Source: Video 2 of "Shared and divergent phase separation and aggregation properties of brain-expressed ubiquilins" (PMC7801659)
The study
The authors compare three closely related human protein quality-control proteins, UBQLN1, UBQLN2 and UBQLN4, in test-tube assays, transfected cells and human brain tissue, asking how each one self-associates. In live cells they study the bright spots (puncta) that the tagged proteins form.

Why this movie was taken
It is one of a set of live recordings of puncta made in addition to photobleaching-recovery experiments. This one shows wild-type human UBQLN1 fused to eGFP, overexpressed by transient transfection, most likely in HEK-293T cells, the line used for the live eGFP work. Grey-white signal on black is taken to be eGFP-UBQLN1 fluorescence. It is a single-panel, very small crop (39 by 39 pixels, 181 frames). The live imaging in the paper used a confocal microscope with a 40x water lens, about 24 h after transfection. The stated scale bar is 2.5 µm. The frame interval and total duration of this movie are not stated, nor is any bleaching.

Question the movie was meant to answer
How do eGFP-UBQLN1 puncta behave over time in a living cell, in position, shape, size, number and relation to neighbouring puncta?

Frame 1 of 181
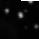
UBQLN1 is a shuttle protein of the quality-control system. Its C-terminal UBA domain binds ubiquitin, its N-terminal UBL domain docks on the proteasome, and its middle region, with STI1 repeats, binds chaperones and hydrophobic clients and supports self-association. From other work, ubiquilins can condense through many weak contacts, and ubiquitin binding can loosen these assemblies. Here transfected cells overexpress eGFP-UBQLN1, so assembly is probably favoured beyond its normal level. The movie asks whether the resulting puncta stay put, change shape, fuse, split or dissolve.

At the start, UBQLN1 is already concentrated in several separate puncta, so they formed before filming began. Three stand out in the open field, with another partly hidden by the scale bar, and two much fainter spots lie nearby, either holding less protein or sitting out of focus. The brightest punctum is slightly elongated, which could mean a deformed droplet, two unresolved puncta touching, or motion during the scan; the others look round, but at under about a micrometre, optical blur rounds any small object. The cytosol between them is nearly black, suggesting strong enrichment in puncta, although display contrast could hide a diffuse pool. One frame cannot separate liquid condensates from solid aggregates or vesicle-associated protein.

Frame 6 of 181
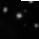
The UBQLN1 puncta persist as separate bodies and jiggle within the cytoplasm, each on its own path. The outermost punctum and the brightest one both shift by a fraction of their own width, but the brightest reverses part of its path, while the punctum across the field and the faint upper spot stay nearly in place. Drift of the whole cell therefore cannot explain all the motion. Local thermal and motor-driven agitation of the cytoplasm, perhaps with loose tethering, probably does; nothing here shows sustained directed transport.

The brightest punctum loses its original elongation, becomes nearly round, then looks slightly broader along a different axis. That makes a fixed elongated shape less likely, though a soft droplet deforming, an uneven body or touching pair rotating, and movement during the scan all remain possible. No puncta fuse or split. The faint lower spot wavers in strength, which could be focus or noise, so it does not establish dissolution.

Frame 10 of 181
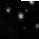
The UBQLN1 puncta are now carried partly together: the outermost, the brightest, the one across the field and the faint upper one all shift in the same general direction, which suggests bulk cytoplasmic flow or drift of the cell or stage. Individual motion adds to this. The outermost punctum advances steadily, about twice as far as the brightest, so their gap narrows slightly but stays several punctum widths. Such a short run could be random motion, local flow or motor-linked transport.

The outermost punctum goes from elongated to nearly round, while the brightest rounds up, then lengthens along a nearly perpendicular axis. Both behaviours fit soft, deformable condensates, but tumbling of an uneven body or motion during the scan remains possible.

The faint lower spot seems to jump sideways to the shared drift, although a second dim punctum coming into focus could look the same. The punctum behind the scale bar looks brighter because it is emerging, so this is not evidence of growth. No fusion or splitting occurs.

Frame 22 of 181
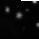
The UBQLN1 puncta are again moving independently, so the shared drift of the last interval has not continued. The brightest punctum first edges away from the outermost one, then jumps back toward it around frame 16 and ends slightly closer. The faint upper punctum does not make that jump, which points to local cytoplasmic jostling. The punctum at the scale bar jitters in place until frame 17, then shifts by over half its own width along the bar within about two frames and stays there. One such burst is too short to establish motor transport.

The brightest punctum also loses about a quarter of its peak eGFP-UBQLN1 signal and broadens, ending with an irregular outline, while its summed signal falls by only about an eighth. The others do not fade, so uniform bleaching is unlikely. A flattening droplet or rearranging cluster would spread the signal like this, and slight defocus could account for the rest, so it does not show that UBQLN1 is leaving. The outermost punctum elongates from about frame 18 and stays so, either deforming or turning an uneven body into view. No punctum clearly fuses or splits.

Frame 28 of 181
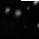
The two leading UBQLN1 puncta draw closer, almost entirely because the brightest one moves. It advances from about frame 24 and ends roughly half its width away, while the outermost only jitters in place, so their gap shrinks by about a sixth but they do not touch. The faint upper punctum takes a similar step around frame 27, whereas the one at the scale bar moves the opposite way. A local cytoplasmic flow or shared attachment could link the first two, but whole-cell drift cannot explain all of this. Nothing shows that the puncta attract each other.

The brightest punctum's irregular outline smooths by frame 23, stretches through frames 25–26, then broadens again, so it was not breaking apart. The outermost swings from elongated to nearly round, looks notched at frame 27, and is a single tilted oval by frame 28. Such reversible changes suit soft condensates or mobile clusters, though tumbling and scan motion remain possible. The punctum across the field is slipping out of the crop, not dissolving.

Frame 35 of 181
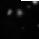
The UBQLN1 puncta keep moving separately, and the earlier approach of the two leading ones does not become a steady convergence. The outermost now does most of the travelling. It creeps sideways to its neighbour until frame 31, then steps toward it by frame 33. The brightest, however, steps away between frames 30 and 31, so their gap widens and narrows from frame to frame and ends only slightly smaller. The faint upper punctum drifts against the outermost one's sideways creep, which favours local cytoplasmic agitation over whole-cell drift or mutual attraction.

The brightest punctum stretches and bends into a bean shape by frame 30, then becomes nearly round by frames 34–35. It is still about as broad as at frame 28, and its peak and summed eGFP-UBQLN1 signal are each lower by about a tenth. Surface tension in a soft condensate could remove the bend, but a pair turning end-on should have looked brighter, not dimmer; a small shift in depth probably adds to the change. Meanwhile the outermost goes from compact to elongated, so the two shape changes are not synchronised. Neither splits, and they do not fuse. The punctum at the crop edge dims, probably by leaving view or focus, so dissolution cannot be inferred.

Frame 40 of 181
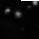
The outermost UBQLN1 punctum reveals a two-part structure and then becomes compact again. Its oval body tilts, by frame 37 a brighter head stands out from a dimmer tail, and at frame 38 the tail is a distinct lobe joined by a narrower waist. By frame 40 the tail is only a stub and the head is brighter. A soft condensate stretched by cytoplasmic forces could pull back this way, as could two touching condensates coalescing. The notch at frame 27 also makes a lasting pair, now rotating, plausible. No small punctum arrives and no fragment leaves, so neither fusion nor fission is established.

The larger neighbour stays round until frame 38, then turns broad and angular, so its rounding was not a final relaxed state. Both puncta shift the same way sideways but oppositely along the other axis, widening their gap by about a tenth. The faint upper punctum barely moves, which again argues for local agitation rather than attraction between puncta.

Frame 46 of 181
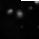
The outermost UBQLN1 punctum probably keeps a lasting two-part structure. Its tail stub disappears into a sideways oval by frame 42 and the body is more compact by frame 43, but a dimmer lobe reappears beside the bright head at frame 44 before merging into a tilted oval by frame 46. This recurrence weakens the idea that two droplets were completing coalescence around frame 40. A rotating joined pair, or one soft body repeatedly stretched, fits better. The larger neighbour loses its angular outline and becomes rounder by frame 43, then slightly oval again, as a deformable condensate or mobile cluster might.

The four brighter puncta share a net sideways shift, probably from local flow or cell drift, but their timing differs. The outermost advances almost throughout, while its neighbour first backs toward it, then moves ahead with it from frame 44. Their gap closes by about a tenth, mostly by frame 43, without contact, so attraction is not established.

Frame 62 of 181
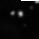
The two leading UBQLN1 puncta come closer without touching, their gap shrinking by about a fifth. The larger moves toward its neighbour by frame 51, partly undoes this by 55, and the outermost then steps inward between frames 57 and 59. Both, and the faint upper punctum by a similar amount, drift back sideways by about frame 54 and forward after frame 59, so swaying cytoplasm or cell movement adds to individual jostling. The faint lower spot, if it is one body throughout, travels about its own width, mostly alongside the pair, and ends only a little nearer to the larger punctum, so local flow is enough to explain it.

The larger punctum is angular at frame 51, then brightens abruptly between frames 56 and 58 and becomes more compact. Its summed eGFP-UBQLN1 signal rises by about a quarter, so contraction alone cannot explain the change; it returns close to its level at the start, so a punctum moving back into focus is likelier than recruitment. The outermost does not brighten and the upper punctum dims at the same moment, so the puncta probably sit at different depths. The outermost becomes round, briefly wedge-shaped at frame 57, then oval. No separate second lobe returns, weakening the lasting two-part interpretation. No fusion or fission appears.

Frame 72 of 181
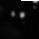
The two leading UBQLN1 puncta separate again, undoing much of their last approach: their gap widens by about a sixth. The larger drifts away in small steps throughout, while the outermost steps back at frame 68 and then returns. The faint upper punctum travels most of its own width overall in the larger one's direction, but takes its biggest step at frame 69, when the larger hardly moves, and the one at the scale bar ends displaced in the opposite direction. Uneven cytoplasmic flow probably carries them, and the proximity of the leading pair has not committed them to fusion. The faint lower spot approaches the larger punctum haltingly without contact.

The larger punctum is compact at frame 65, notched with a shoulder at frame 69, wedge-shaped at 70, then blockier. The outermost turns from a tilted to an upright oval, passing through near-roundness. Soft condensates or rotating clusters fit both. Both lose peak brightness, but their summed eGFP-UBQLN1 signal ends almost unchanged, so the same protein is spread over a broader outline rather than lost or bleached. A dim body at the crop edge and a broad haze in the open field appear, probably UBQLN1 lying outside the focal plane. No fragment detaches.

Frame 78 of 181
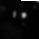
The outermost UBQLN1 punctum is being drawn out, or is turning its long axis into view. It is compact at frame 75, then lengthens into a slim rod about twice as long as wide, with a faint waist between two similar ends at frame 77; at frame 78 it is still one body. Its peak dims as it lengthens, as expected if the same eGFP-UBQLN1 spreads over a longer outline, though some defocus may add to this. The waist revives the two-part interpretation I had weakened at frame 62. A stretched soft condensate or a joined pair seen side-on both fit, and no fission has occurred.

The larger neighbour goes from angular to round and brightens, so its recent dimming was reversible. The pair shifts sideways together by about a third of a width, mainly at frames 73 and 78, with its gap nearly unchanged, probably carried by local flow. The punctum at the scale bar runs faster from frame 75 and is leaving the crop, while the faint upper one barely moves and dims. The faint lower spot no longer approaches the larger punctum.

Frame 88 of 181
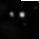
The two leading UBQLN1 puncta finish their last shared drift by frame 80, then reverse together. The outermost turns back first and travels further, about 0.4 µm against 0.3 µm for the larger, so their gap widens by about a tenth by frame 83 and stays wider. The faint upper punctum edges the other way. The faint lower spot nears the larger punctum until about frame 81, then retreats and shifts aside. A local flow that reverses, or a shared attachment, fits better than whole-cell drift or attraction.

The outermost punctum's rod was not a prelude to fission. It shortens by frame 81, becomes a slim tilted rod at frames 84–85, bends at 86, then contracts into a compact, brighter oval. Its summed eGFP-UBQLN1 signal also recovers by about a sixth, so a return toward focus contributes to the brightening. Bending points to a flexible body, such as a soft condensate or loosely joined pair, though motion during the scan could mimic it. The larger punctum is broad and angular at frames 80–81, then rounds and brightens, so its changes remain reversible. No puncta fuse or split.

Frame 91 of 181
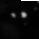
The two leading UBQLN1 puncta reverse direction again and move back together over part of the path they had just covered, each by about 0.25 µm, with almost no net change in their gap. The larger moves first and the outermost catches up mainly at frame 91, so their gap opens slightly and then closes. Meanwhile the faint upper punctum shifts in a different direction and the faint lower spot moves little. A second shared reversal strengthens the case for a swaying stream of cytoplasm, or a shared attachment, moving the pair; whole-cell drift alone does not fit.

The larger punctum dims at its peak by about a fifth and broadens into a blocky shape by frame 90, then partly regains its peak. Its summed eGFP-UBQLN1 signal does not fall, so this is spreading of the same protein rather than loss or defocus. The outermost stays a tilted oval until frame 91, when it trails a short, dim taper behind its direction of travel. Drag on a soft condensate could do this, but so could a dim second lobe turning into view or motion during the scan. Nothing detaches or fuses.

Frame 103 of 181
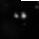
The two leading UBQLN1 puncta come closer than in any earlier note, yet stay separate. The outermost does most of the travelling, with a small reversal around frame 97. The larger holds nearly level along that line until it steps toward and alongside its neighbour by frame 103. Their gap shrinks by almost a third, and a narrow dark cleft remains with no bridge of eGFP-UBQLN1. The faint upper punctum moves the opposite way across that line and brightens, while the lower one ends near its start, so uneven local flow still explains the approach without attraction.

The outermost broadens and dims at frame 93, bends, becomes a slim tilted rod at 97, then is compact by 101, again as a flexible body or joined pair might. The larger is angular, then rounder. At frame 103 both taper in a similar direction, roughly behind their recent movement. Shared shear could stretch them, but motion during the scan would taper both too, which weakens the drag reading of frame 91. Neither fuses or splits.

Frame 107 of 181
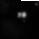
The two leading UBQLN1 puncta have come into apparent contact, the first time their eGFP-UBQLN1 signals join. The outermost does nearly all the closing, advancing on every frame; the gap stalls only around frame 106, when the larger shifts slightly away before the outermost catches up. Their centres end about two-fifths closer, roughly 0.6 µm apart. The dark cleft starts to fill at frame 104, is a faint bridge by 105 and a clear one by frame 107, with two separate peaks still present.

This could be docking or an early fusion neck between soft condensates, but overlapping blur from two close, separate bodies would look similar, so material exchange is not shown. The outermost also broadens, with a dim taper trailing behind; stretching or another lobe turning into view could explain it.

The pair, the faint upper punctum and the lower spot all shift the same way across the line of approach, though at different times, so flow or cell drift adds to the motion. It does not account for the closing itself, and chance jostling remains as plausible as attraction.

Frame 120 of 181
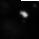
The two leading UBQLN1 puncta now behave as one joined body, the strongest evidence of fusion so far. Their narrow bridge fills in by frame 109, leaving only notches at the junction; a lopsided dumbbell remains at frames 113–115, and by frame 116 it has become a smooth, brighter teardrop with a single peak. The body then tilts as a unit and becomes a rod by frame 118, so a physical connection is likelier than the chance overlap I allowed at frame 107. Its summed eGFP-UBQLN1 signal matches that of the two puncta added together, so the material of both is still present.

Surface tension probably drives the merging, as weak UBQLN1 contacts re-form across the junction. Yet the body does not round up: it stays at least one and a half times as long as wide and is bent at frame 120, with a dimmer end. Viscous or partly gelled material, or continued cytoplasmic pulling, could explain this. Two adherent puncta below the resolution limit could look the same, so full mixing is unproven. The peak brightens while the total stays the same, so the signal is being packed more tightly rather than added to from outside.

The faint upper punctum drifts toward the body and dims but stays separate.

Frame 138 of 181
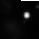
The fused UBQLN1 body finally rounds up, which strengthens the case that two puncta coalesced. It first partly resolves into two again: at frames 123–124 its dim end stands out as a lobe behind a shallow waist, but the eGFP-UBQLN1 bridge never breaks and stays at more than four-fifths of the lobe's own brightness. The lobe becomes a tail on a compact, bright head by frame 126, shortens by 129, and leaves only a corner at 132; from about frame 131 the body is nearly as wide as it is long. It ends as a single-peaked, nearly round oval, broader than the earlier rod was thick. Its summed signal does not fall, so the lobe was drawn in or turned behind the head, not detached or lost from focus.

That is what a soft condensate should do as surface tension draws the lobe in, so the failure to round at frame 120 was a delay, probably from viscosity or cytoplasmic pulling. A joined pair turning end-on could look similar, so only renewed lobes, or their continued absence, can test this.

The body and faint upper punctum shift sideways together with little change in their separation, partly in one jump at frame 138, suggesting shared flow or drift. The faint lower spot stays separate.

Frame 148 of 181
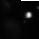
The merged UBQLN1 body stays in one piece and departs only modestly from the round form it had just reached. It is still nearly round at frame 140, angular at 141, then broad at 143 with an off-centre peak and a weak shoulder. It narrows into a tilted oval with a dim taper by 145, when it is about a quarter longer than wide, becomes a teardrop at 146, and is a compact oval with a faint skirt on one side by 148. No waist or separate lobe returns, which favours coalescence over a lasting pair. The shoulder at 143 still leaves incomplete mixing, or a pair seen partly end-on, possible. Cytoplasmic forces probably keep deforming a soft condensate, though motion during the scan could produce the tapers.

The body moves sideways by about a third of its width, mostly between frames 146 and 148. The faint upper punctum stays separate but is now cut by the crop edge, so its motion can no longer be compared. The eGFP-UBQLN1 peak dips and recovers, and the summed signal ends lower by less than a tenth, which a small depth shift could explain, so no lasting protein loss is evident.

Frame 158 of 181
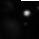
The merged UBQLN1 body still holds together, and its shape changes keep reversing. Its tilted oval loses the dim skirt by frame 150, flares into a wedge at 151, shows one pointed corner at 153, broadens at 155 and is nearly round again by 158. No waist or second peak returns, so the test set at frame 138 increasingly favours coalescence over a pair turning in and out of view. A soft condensate pushed by the cytoplasm and pulled back by surface tension would behave this way, though rotation of an uneven body remains possible. Its peak and its summed signal both end about a tenth lower, so spreading alone is not enough; a slight depth change or some bleaching is likelier than UBQLN1 loss.

The body shifts back and forth until frame 153, then travels nearly half its width by 158. Meanwhile the faint lower spot hops away, mainly between 153 and 155, widening their gap by about two-fifths. The faint upper punctum, cut by the crop edge, shows little net shift. Local jostling therefore dominates, with no sign of attraction.

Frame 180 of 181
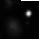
The merged UBQLN1 body stays a single body to nearly the end of the recording, with no waist or second peak. That makes coalescence the best reading of the contact at frame 107, though a tightly joined pair below the resolution limit remains possible. It tapers to one side at frame 162, is rounder and dimmer by 165, becomes a wedge at 169 and a tilted oval by 173–176, then a compact, slightly upright oval by 180. Such reversals suit a soft condensate pushed by the cytoplasm, though rotation or motion during the scan could contribute.

The body fades and then recovers: by frame 173 its summed eGFP-UBQLN1 signal is about a quarter lower, and by 180 it is back at its level of frame 158, with a higher peak in a narrower outline. This full return argues against bleaching or dissolution, and an excursion out of the focal plane and back is the likeliest cause. A broad haze nearby and a second dim body at the crop edge also brighten, probably UBQLN1 outside the focal plane moving closer to it.

The body moves about a third of its width, mostly after frame 169, toward the side where the faint upper punctum leaves the crop. The lower spot dims and wanders without contact, so neither shows dissolution.

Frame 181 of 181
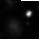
The merged UBQLN1 body ends the recording as one body. In this single step it only changes from a slightly upright oval to a tilted one, with its centre almost in place and its eGFP-UBQLN1 peak essentially unchanged. A soft condensate nudged by the cytoplasm, rotation of an uneven body, or motion during the scan could each do this, so one frame adds little. The lower spot stays separate, and the broad out-of-focus haze persists.

Over the whole movie, the puncta mostly jostle or drift in small groups, and being close did not by itself lead to merging. One pair touched and kept a continuous bridge; a lobe reappeared briefly at frames 123–124, and from about 131 the pair has been one compact body that carried the signal of both. That fits slow coalescence of viscous, deformable UBQLN1 assemblies. It does not prove liquid mixing, because a tightly joined pair below the resolution limit could look alike, and internal exchange would need photobleaching recovery to test. Fewer puncta at the end mostly reflects departures from the crop or focus plus this merger, not demonstrated dissolution.

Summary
UBQLN1 is a ubiquitin-binding shuttle protein that also self-associates. In other work UBQLN1, UBQLN2 and UBQLN4 form liquid droplets, and ubiquitin binding dissolves those of UBQLN2 [PMC12623503]; overexpression probably favours assembly here. The frame interval is unknown, so I give times as frames. At frame 1, eGFP-UBQLN1 is already concentrated in several puncta about half a micrometre wide. Through frame 103 they jostle and repeatedly change shape, probably moved by uneven cytoplasmic flow. The two leading puncta approach and separate several times without merging, and their steps along one axis are correlated. Their signals first join at frames 104–107, the neck fills by 109, and a smooth single peak appears by 116. The joined body is bent at 120 and shows a lobe at 123–124, but the bridge never breaks. It is nearly round from about 131 and carries the summed signal of both puncta. It then deforms reversibly and stays single to frame 181. Slow coalescence of soft, viscous assemblies explains this best, and the authors present the movie as fusion. Other puncta mostly leave the crop or focus.

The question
The movie answers this partly. Position is clear: puncta move short distances, without convincing directed transport; the leading pair even reverses together at frames 80 and 88. Shape changes reversibly, for example the outermost punctum's rod at 78 and compact oval at 88, though rotation, focus and motion during the scan limit interpretation. Size is poorly resolved; no lasting growth, shrinkage or dissolution is shown. The larger punctum's sudden brightening at 57 and the merged body's fading to 173 and recovery by 180 are probably changes of depth. Number falls through one apparent merger plus departures from view. For neighbour relations, closeness alone does not cause merging, but one pair probably coalesces (104–131) and stays together to 181. No fission is established. Liquid mixing is unproven: for UBQLN2, appearance alone cannot separate liquid-like condensates from stable aggregates [PMC10933299]. One merger cannot give a rate.

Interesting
First, rounding lagged behind contact by about 25 frames: the joined body was still bent at 120 and lobed at 123–124. In the companion UBQLN1 fusion movie the body rounds within about ten frames of contact, though the two frame intervals may differ. Fusion time is expected to depend on the ratio of viscosity to surface tension, and on elastic relaxation [PMC8514506], so high viscosity, partial gelling or external pulling could all slow it. I am moderately sure of the delay, less of its cause. Timed 3D imaging of many mergers, relating relaxation time to size, and half-bleaching of merged bodies would test it.

Second, before merging, the outermost punctum repeatedly looked two-part (38, 44, 77). It may be a joined pair or cluster rather than one uniform droplet. My confidence is low because it is near the resolution limit. Super-resolution 3D imaging would separate these.

Third, the two leading puncta moved together long before contact, even when 2 µm apart: their frame-to-frame steps along one axis correlate at about 0.5, against about 0.1 or less with the faint upper punctum. A shared attachment, perhaps to cytoskeleton or membrane, could couple them, but a local flow is equally plausible. Co-imaging microtubules, ER and passive tracer particles, with microtubule depolymerisation, would distinguish them.

